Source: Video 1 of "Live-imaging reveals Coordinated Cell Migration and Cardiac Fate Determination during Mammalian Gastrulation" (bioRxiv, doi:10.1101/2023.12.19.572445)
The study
The authors culture mouse embryos on a light-sheet microscope from gastrulation towards heart tube stages, follow single mesodermal cells by hand, and ask how cells' lineages and paths relate to their final fates.

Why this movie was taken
It is one of the long recordings used for cell tracking. The embryo is T nEGFP-CreERT2/+; R26R tdTomato; cTnnT-2a-eGFP, dissected around E6.5. Tamoxifen given to the mother permanently labels some cells that express T/Bra (a primitive streak and mesoderm gene), and their descendants, with tdTomato. GFP comes from two sources: nuclear GFP reporting T, and cTnnT-2a-eGFP reporting cardiomyocytes. Orange is probably tdTomato and blue probably the GFP channel; the caption does not say. Stacks were taken every 2 min. The printed clock, read as hours:minutes, runs from 00:00 to 33:32. No scale bar is visible. Which of the five embryos this is, and its tamoxifen time, are not stated.

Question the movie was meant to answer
Where are the labelled cells over time, how do they move, and where and when does each signal change?

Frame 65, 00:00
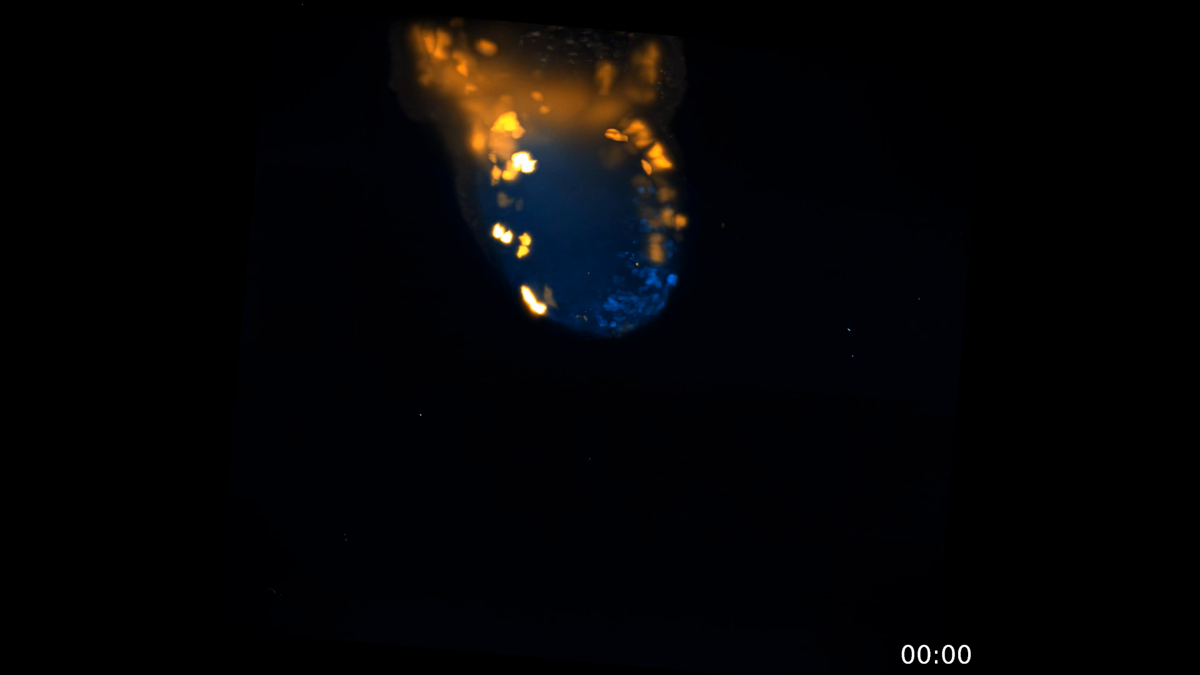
The mouse embryo at gastrulation is a cup of epiblast wrapped in visceral endoderm, with extraembryonic tissue at its open, proximal end. On the posterior side, epiblast cells switch on T, undergo epithelial-mesenchymal transition through the primitive streak and crawl out between the two layers as mesoderm. Other work shows that early-leaving cells largely supply extraembryonic and cranial-cardiac mesoderm, and that T falls once they leave. Nuclear GFP therefore should mark cells expressing T now, whereas tdTomato permanently records past T expression, so sparse clones can be followed towards the heart, where cTnnT-GFP should later report cardiomyocyte differentiation.

Here gastrulation is well under way. GFP-positive nuclei cluster distally beside one flank and reach the tip. A streak runs from the posterior border towards the tip, yet no strong column of nuclei climbs to the border here. This domain is therefore probably the streak's anterior end, where the node and midline mesoderm arise, with more streak facing away, so neither flank can yet be called posterior. Cardiac GFP is unlikely this early. tdTomato cells already occupy the proximal region, probably including extraembryonic mesoderm, and line both flanks. Those on the flank opposite the GFP lack obvious GFP, which fits mesoderm that has left the streak and shut T down. Several lie in tight pairs, possibly recent sisters. One frame cannot show their direction of travel.

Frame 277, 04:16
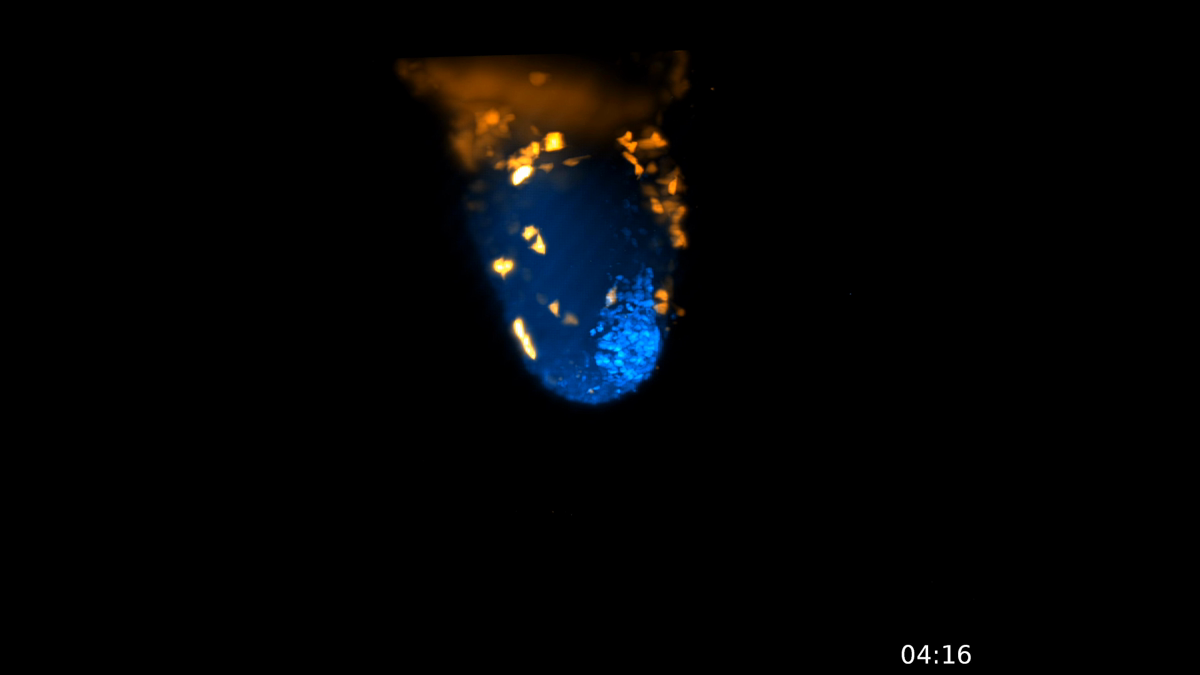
The anterior end of the streak is raising its T expression while the mesoderm already outside it rearranges. Nuclear GFP brightens steadily and more nuclei become visible, making a dense distal domain with weaker signal around the tip. Sparser, dimmer nuclei run from it proximally beside the same flank. In mouse embryos the anterior streak gives rise to anterior mesendoderm that condenses along the midline (PMC4617976), so these nuclei could be early axial cells rather than streak. tdTomato does not brighten in parallel, so the rise is probably real T accumulation, although slight turning of the embryo could add to it. The embryonic cup also lengthens, probably through epiblast proliferation.

On the opposite flank, the tdTomato cells stay GFP-negative and move only modestly. The most proximal bright cells stretch and spread into a row along the embryonic-extraembryonic border, whereas the distal pair stays together. The dim cell beside that pair moves away, rounds up by about 02:10 and is two cells by 02:50, most simply a division, so migrating mesoderm is still proliferating.

Pale tdTomato cells at the edge of the GFP domain may carry both labels, as expected of recent streak descendants, but overlap in depth could mimic this.

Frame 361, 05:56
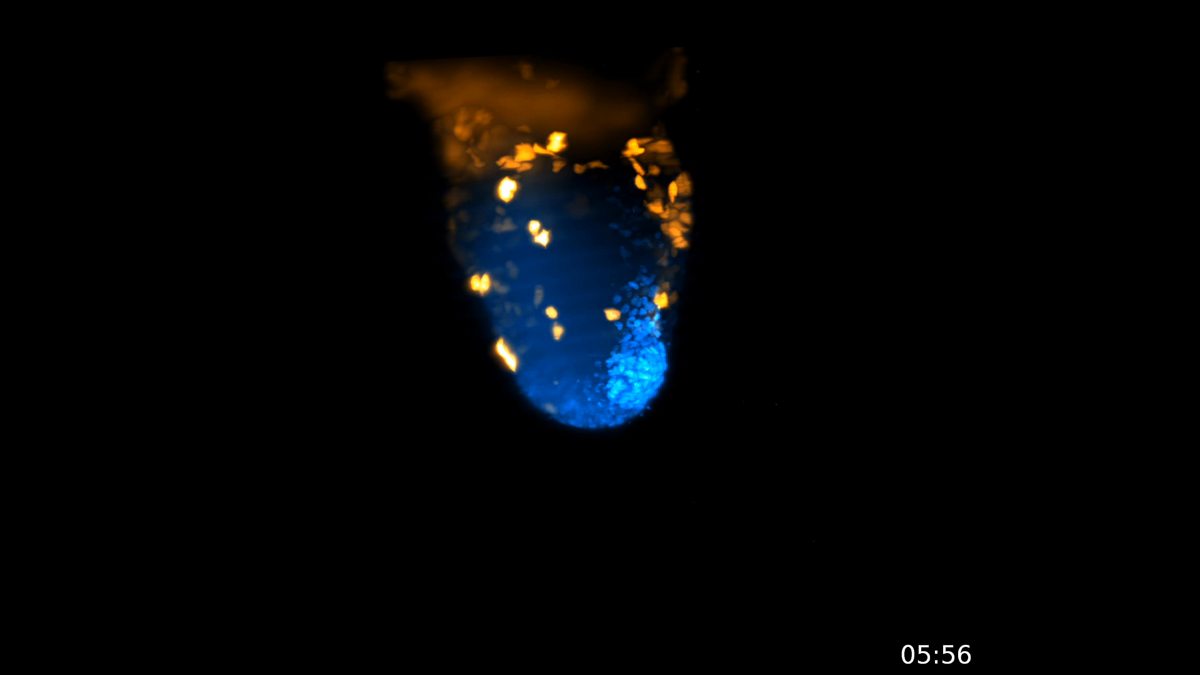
T expression is sustained at the anterior end of the streak while the whole embryonic cup enlarges. GFP remains dense in the distal wall and continues to brighten, and scattered positive nuclei run proximally from it, either early midline mesendoderm or streak seen at a glancing angle. At the edge of the dense domain, the pale cell becomes more distinctly tdTomato-positive and, by 05:56, sits just outside it. This fits a recent streak descendant shutting T down, but the domain's edge also recedes, so loss of overlap could contribute.

The cup lengthens steadily and broadens, which probably carries much of the mesoderm on the opposite flank along with it. Some cells also move individually: the bright proximal cell separates from the border row, moves distally and rounds up, while the lower of the two probable daughters stretches at about 04:48, compacts and realigns beneath its sister. The bright pairs persist, so any sisters disperse slowly.

Additional faint tdTomato cells appear among them and near the tip, either accumulating reporter after recombination or entering view from deeper layers.

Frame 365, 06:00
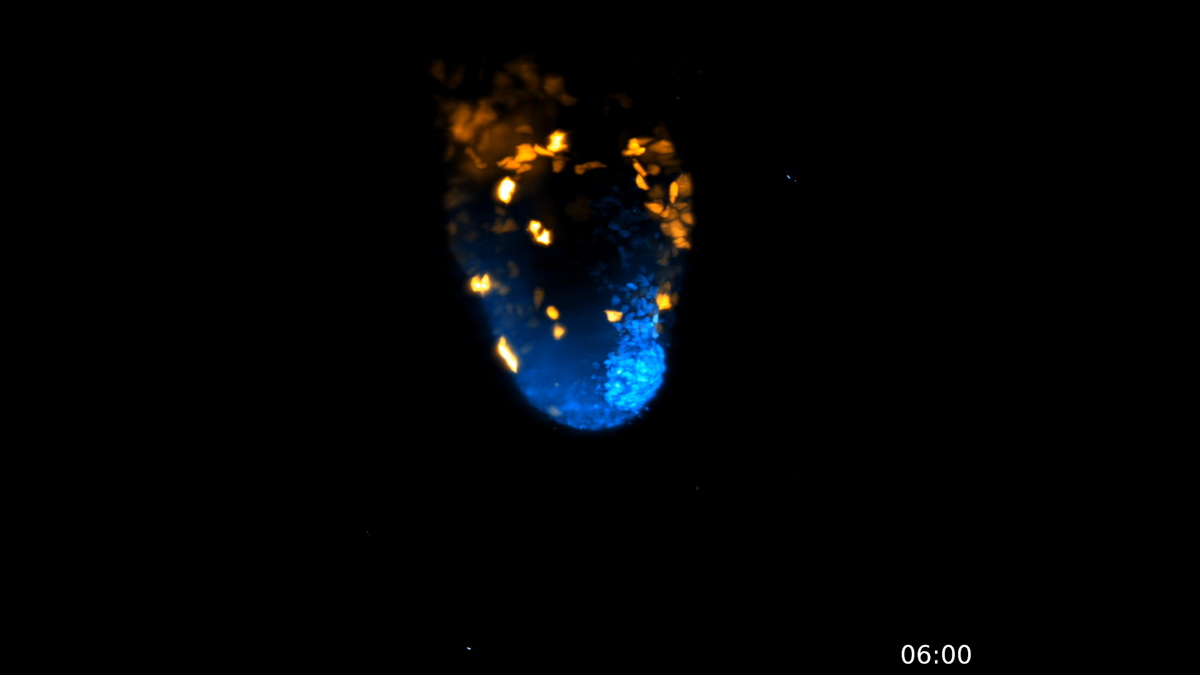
The embryo itself barely changes in these four minutes. The bright tdTomato pairs, the border row and the dense GFP domain all keep their places, and the pale cell at that domain's edge only becomes slightly more angular. The proximal haze and central GFP background drop abruptly while the cells stay put, so this is most likely a change in the imaged depth or acquisition, not loss of tissue or T expression. GFP haze remains around the tip and along the opposite flank, where deeper T-expressing streak may lie.

The clearer view does show more of the anatomy. Many separate tdTomato cells appear in the extraembryonic region above the border row. They were probably already there, and fit early streak descendants that became extraembryonic mesoderm. Weakly GFP-positive nuclei stand out from the dense distal domain almost to the border, scattered over the surface facing us. Midline mesendoderm spreading anteriorly from the organiser would look like this, though a glancing view of the streak, or departed mesoderm carrying residual GFP, is possible. Intensities before and after this step are not directly comparable.

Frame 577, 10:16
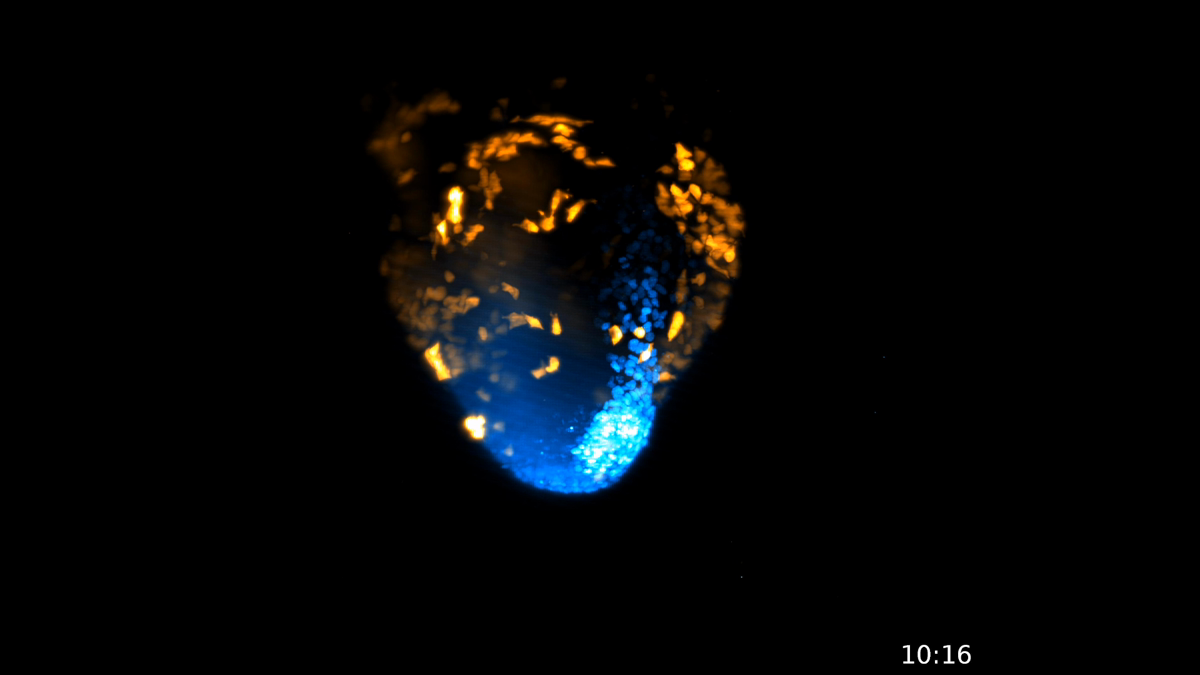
The embryo is entering a phase of rapid expansion as the T-expressing domain grows into a long band. The band lengthens by about 40% from 06:00 while the embryo lengthens far less, and its cells thin out proximally, which fits axial cells being added from the anterior streak or node towards the border better than a streak simply stretching. GFP rises most in the compact distal domain, the probable organiser. The proximal half bulges outwards, especially after about 08:10, while the tip advances. At the border, tdTomato cells stretch into an arch around a dark space, probably mesoderm at the rim between embryo and yolk sac.

Mesoderm continues to multiply and disperse. The bright pair below the border becomes at least three cells by 07:26, then a loose, protrusive group, so sisters do not always stay together. Bright groups on the flank opposite the band shift distally with the tip, mostly as the tissue grows. Many dim tdTomato cells emerge around them, and the mesoderm beside the band enlarges.

The cell at the edge of the band appears as two by 07:26, probably by dividing, and these cells remain over the band. No cardiac GFP is apparent.

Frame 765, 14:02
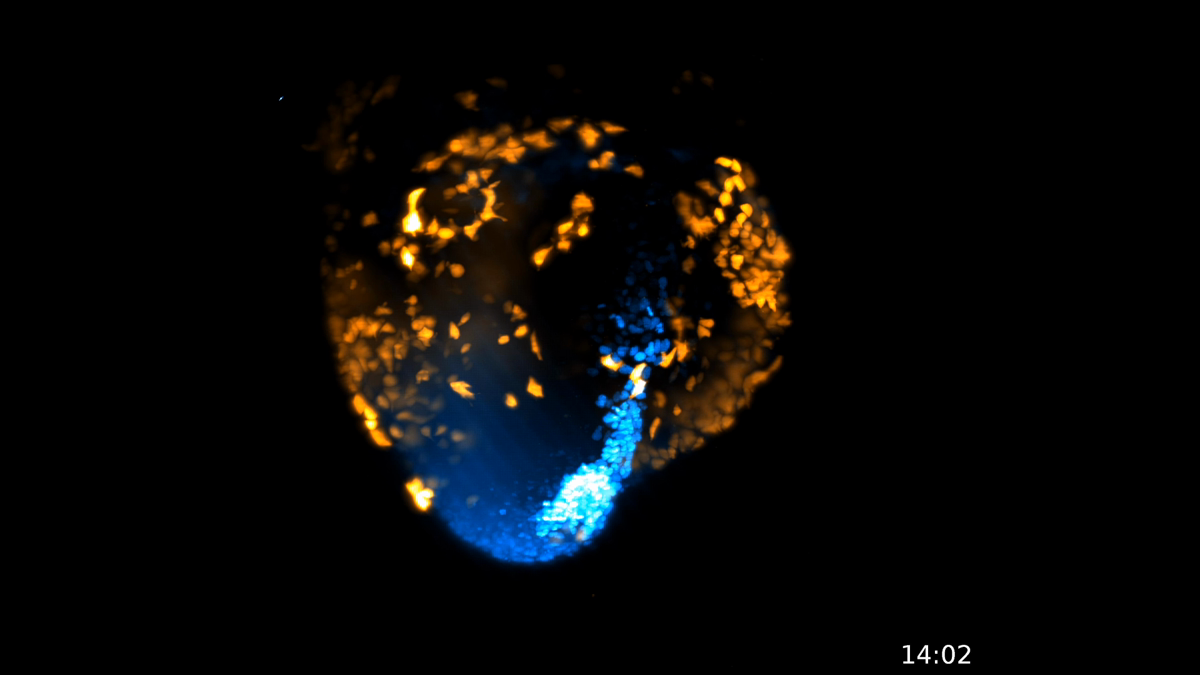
The T-positive band is converging and extending: between 10:16 and 14:02 it lengthens by roughly a quarter and narrows while covering about the same area. That is expected of midline cells intercalating to form head process and notochord, which mouse node descendants do by convergent extension (PMC4617976). The strongest T expression stays in the compact distal domain, the probable node, which moves with the advancing tip. Farther proximally, nuclei become sparser and more scattered. A few labelled cells stay on the band, some apparently positive for both signals, so they either belong to it or lie over it.

A second, faint and hazy GFP signal appears at the proximal border from about 13:30, beneath the tdTomato arch. Its place beside the yolk sac is where cardiac reporters first appear in other mouse embryos (PMC5731822), so this may be the first cTnnT-GFP.

On the flank opposite the band the mesoderm grows more populous and brighter, through proliferation, reporter accumulation or movement into view. The elongated flank group resolves into several cells by 11:32, consistent with division. The tight distal cluster stays together while its mid-flank neighbours separate. Proximally, tdTomato cells form a ring around a dark space by 12:08 and extend protrusions around it.

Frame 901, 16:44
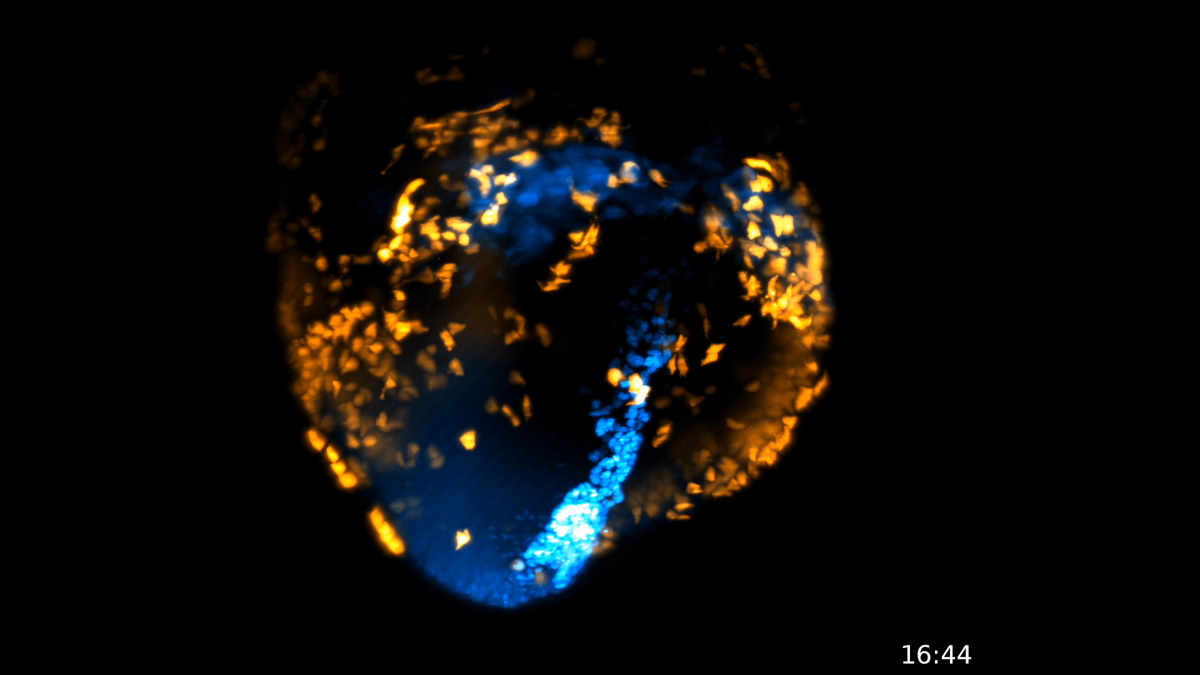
Cardiomyocyte differentiation is probably beginning: cTnnT-GFP strengthens along the proximal border, while T stays concentrated in the midline. The hazy signal brightens steadily beneath the proximal tdTomato row, first near the midline and in one half of the arch. The other half reaches the same weak level about an hour and a half later, although it may lie deeper. By 16:44 a weak bridge joins them across the end of the T band. An arch at the anterior border beside the yolk sac fits an early cardiac crescent (PMC5731822), and its haze fits cytoplasmic cTnnT reporter better than nuclear T-GFP. Some labelled cells within it are turning pale, as streak descendants activating the reporter would.

The T band keeps lengthening and thinning, consistent with axial convergence. Around the proximal dark space, the tdTomato ring loses its outline and the cells above flatten.

Mesodermal cells combine growth-driven displacement with active crawling. One near the tip stretches into a long, thin shape by 15:22, then shortens and brightens distally. Two mid-flank neighbours round up at 15:22 and respread, possibly around division. The brightest flank groups instead stretch into continuous rows along the outer contour, so they could be endoderm, which also descends from T-expressing cells.

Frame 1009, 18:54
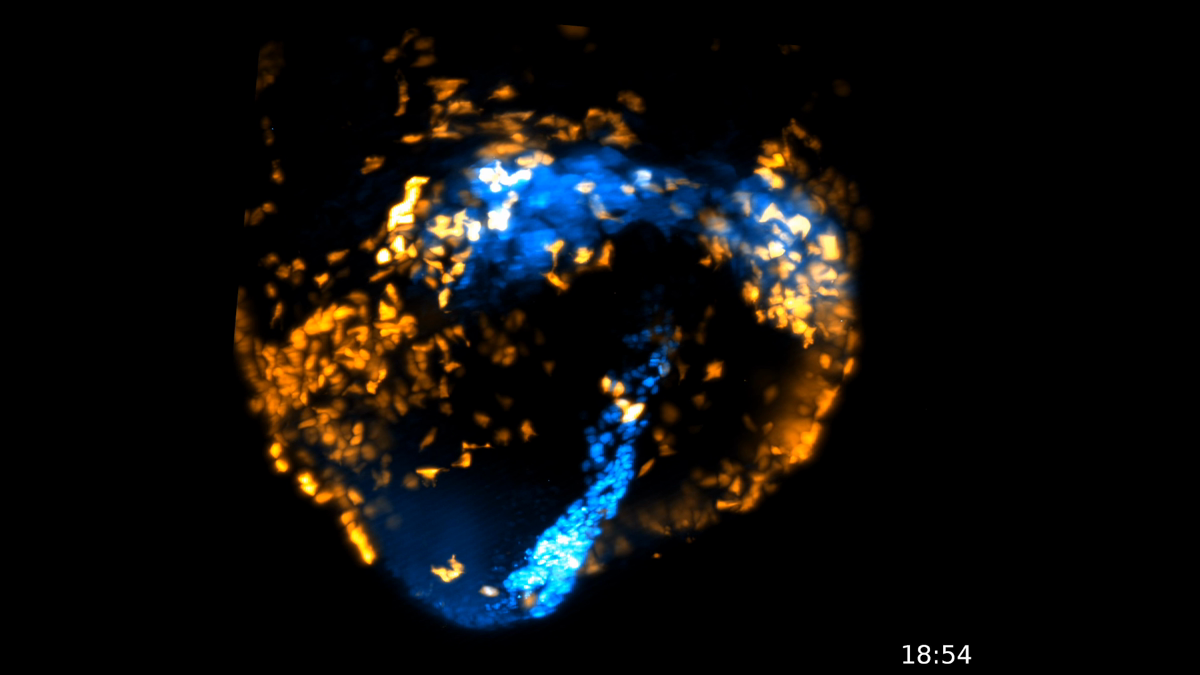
The cardiac crescent is differentiating: its probable cTnnT-GFP strengthens steadily and spreads distally and into the second half of the arch. The signal now resolves into broad, cell-sized patches rather than compact T-type nuclei, which supports cytoplasmic cTnnT reporter over deep T-GFP. Many bright tdTomato cells in both halves turn pale, so labelled streak descendants are probably becoming cardiomyocytes, although overlap in depth is possible. A few tdTomato cells line up along the crescent's distal edge. The crowded mesoderm on the flank distal to it grows denser but stays GFP-negative, so differentiation is restricted to the border region.

The midline keeps strong T distally, near the probable node, while its proximal nuclei become fewer and dimmer. The most anterior axial cells may be lowering T or moving deeper. The labelled pale cells hold their place on the band.

The tip cell repeatedly stretches and retracts, and from about 18:32 it resolves into two adjoining bodies, either a division or one strongly drawn-out cell. A mid-flank cell sends out long processes, so both are crawling. The bright outer-contour row breaks into separated groups as the flank expands.

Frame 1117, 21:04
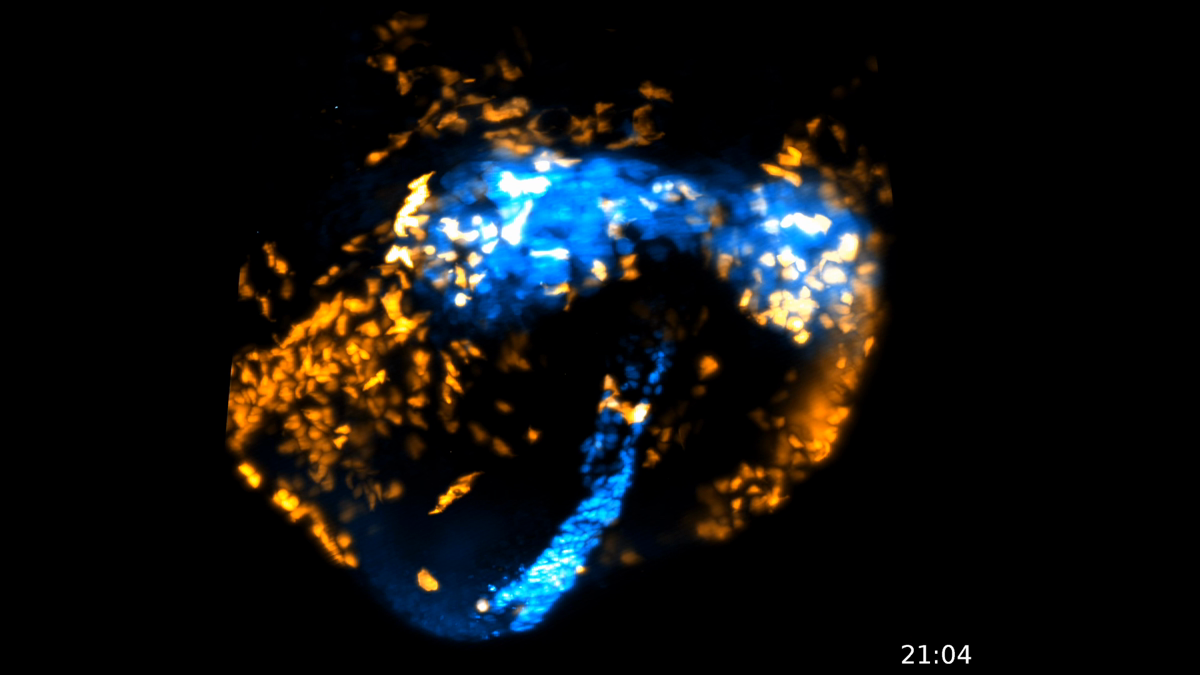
The cardiac crescent is strengthening its probable cTnnT-GFP expression: the signal brightens across the whole arch, including the thinner bridge over the midline, and many more tdTomato cells turn pale in both halves, which fits streak descendants becoming cardiomyocytes. Its distal edge now borders crowded mesoderm that remains GFP-negative, so a sharp limit separates differentiating from undifferentiated cells. Many of those GFP-negative cells become more elongated and similarly oriented, suggesting collective alignment.

The T-positive midline narrows further at its distal end while staying bright, so axial cells are probably still intercalating. The labelled cells on the band keep their place and, by 20:42, appear linked by a process.

Two mid-flank cells draw together by 20:00, then lie side by side as a spindle, so crawling cells can meet as well as disperse. The tip cell separates into two bodies from about 19:18, which rejoin through a bridge at about 20:20 and end as one compact body by 21:04. One cell stretched around a thin connection would do this, but two sisters moving apart and coming back into contact is also possible.

The outer-contour row thins, and a gap opens between it and the mesoderm, favouring a separate endodermal layer.

